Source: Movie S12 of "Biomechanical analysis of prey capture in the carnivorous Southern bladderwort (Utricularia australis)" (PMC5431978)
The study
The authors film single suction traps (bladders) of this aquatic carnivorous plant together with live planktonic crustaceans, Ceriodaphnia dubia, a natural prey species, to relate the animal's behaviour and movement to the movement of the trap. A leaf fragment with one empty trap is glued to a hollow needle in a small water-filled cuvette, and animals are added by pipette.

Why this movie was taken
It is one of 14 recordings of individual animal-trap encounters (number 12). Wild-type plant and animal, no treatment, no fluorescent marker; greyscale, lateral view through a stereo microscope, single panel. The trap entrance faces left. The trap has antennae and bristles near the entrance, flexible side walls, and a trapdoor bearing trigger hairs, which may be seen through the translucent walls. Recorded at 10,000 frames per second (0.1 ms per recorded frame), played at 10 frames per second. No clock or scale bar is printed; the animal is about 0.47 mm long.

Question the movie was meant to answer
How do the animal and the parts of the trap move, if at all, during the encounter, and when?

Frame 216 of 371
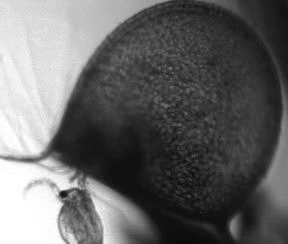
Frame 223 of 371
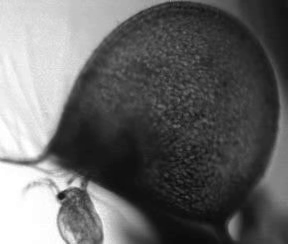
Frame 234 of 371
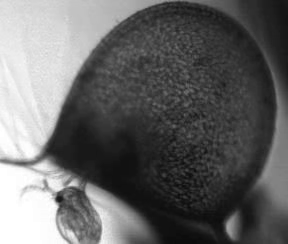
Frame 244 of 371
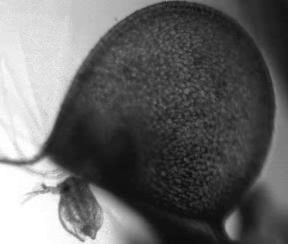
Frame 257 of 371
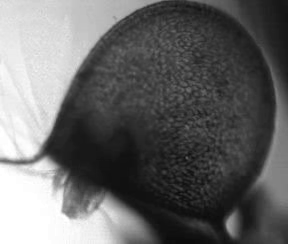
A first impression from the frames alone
The limb is drawn straight at the firing door, but the body waits more than 2 ms before being sucked in. Seen: the bladder starts moving at about frames 211-212. The looped limb gathers into one short straight strand running into the dark entrance by frame 223 and keeps nearly the same length to frame 234. The body only shifts and pivots, with the eye tipping away from the door, and the surge comes after about frame 236. Inference: a small limb drag-coupled to or caught at the door may leave the broad body in weak flow until it lies close enough to obstruct the opening. The approach of the bladder toward the prey may itself bring the body into range. A partial door opening is another possibility.

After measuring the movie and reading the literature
Slow-opening trap takes limb first, body later
In one filmed capture, a bladderwort trap's mouth moved forward over a water flea's antenna while the animal's head stayed almost still for about 2 thousandths of a second before being pulled in; a door that the authors scored as unusually slow may explain the wait, but this was not tested.

What could not be tested comes first: the door is hidden in the dark entrance, there are no tracers here, and no limbless prey. The cause of the delay is therefore inferred.

What is seen, in this one event: the bladder begins to move at frames 211-212. The looped antenna becomes a short single strand by about 217-223. The top of the head does not move toward the trap until 232-234 and clearly accelerates at 236, a wait of 2.1-2.5 ms. The eye swings about 7 pixels away and then returns. A slow drift in that direction already existed before firing, so not all of the pivot is due to it.

One correction: the mouth itself advances about 10 pixels (~75 µm), 70% of it by 223, over a head that stays put. This is the paper's forward strike, 0.08 mm here, and it probably hides much of the limb; limb length was not tracked.

The likeliest cause for this event is a slow door and a tight fit. The authors scored this door as the slowest of 14 (1.7 ms) and the prey as 78% of the entrance. Matching the fast release at 264-265 to their peak acceleration puts opening at about 211-228, which covers most of the wait, and Fig. S10 plots the slow start. Wall strain had reached about a quarter of its peak at 223 and under half at 235, a weak proxy for inflow.

Evidence against this reading: CE 11 and CE 08 have fast doors yet the next longest lags to peak acceleration, so a slow door is not a general cause. Lag rises with size ratio across 14 events (rho 0.84), but post hoc and mixed with friction during passage, which the paper already describes. I lowered the probability to 55%.

Limb capture is neither shown nor excluded. Seven antenna-touching events do not lag more than seven others (p 0.62, low power). In CE 03 and CE 10 the limb also gathers in first, but the body follows within about 0.3-0.6 ms by eye. The long wait appears in 0 of 5 other movies; CE 08 and CE 09 gave no firm onset. CE 11's moving bubble is weak evidence of early inflow because the door pushes it.

The nearest work is the source itself; a simulation treats antennae as a sail but holds prey fixed. Only the limb-first description is left, in 3 of 6 movies viewed. Supplement pages 2-4 and Figs 1 and 4 were not viewed.

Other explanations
1. Limb caught or drag-coupled at the door delays the body: about 15%. For: one short strand, off-axis pivot. Against: 7 antenna-touching events v 7 others show no lag difference (p 0.62; from full opening p 0.90), but low power and antenna contact is not the same as a held limb; CE 03 and CE 10, limb at entrance, wait only ~0.3-0.6 ms. Not excluded.
2. Forward strike brings the body into range: about 15% as the timing cause. For: mouth advances ~75 µm. Against: nearly complete by 231, before the head goes.
3. No inflow until 236: about 10%. Against: the limb bundles in and some wall strain accumulates earlier. CE 11's bubble moves and a speck lies deep by frame 60, but that is another trap, the door itself pushes the bubble, and the prey is already moving by then, so this is weak evidence.
4. Active limb stroke: about 5%. For: the paper scores an antenna return stroke at triggering. Against: gathering follows trap onset within ~0.6 ms.

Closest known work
Nearest: PMC5431978 (source, opened): same event, delayed prey speed plotted and forward strike measured. Left as new: only the description that the antenna is gathered in while the head stays still (1 event long, 2 others brief). PMC13524955 (passages opened): simulated flow on fixed Ceriodaphnia, antennae as a parachute/sail in suction; same idea of antennal drag, but prey held still and no forward strike. PMC4717191 (passages opened): aspiration zone ~500 µm, fluid to 600 g and 1.5 m/s; no limb-body timing seen in those passages. PMC5608911, PMC9223663: search results only, not opened.

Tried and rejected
Onset as compression artefact: rejected. Body-patch and lip tracks: discarded at low correlation. Antenna contact as predictor of lag: no difference, low power. Slow door as a general cause of lag: contradicted by CE 08 and CE 11, so confined to this event. Direct view of the door: too dark. Wall difference in CE 08 and CE 09: too weak for a firm onset. Not run: limb-length tracking, prey tracking in the other five movies, correlation of lag with door-opening time.

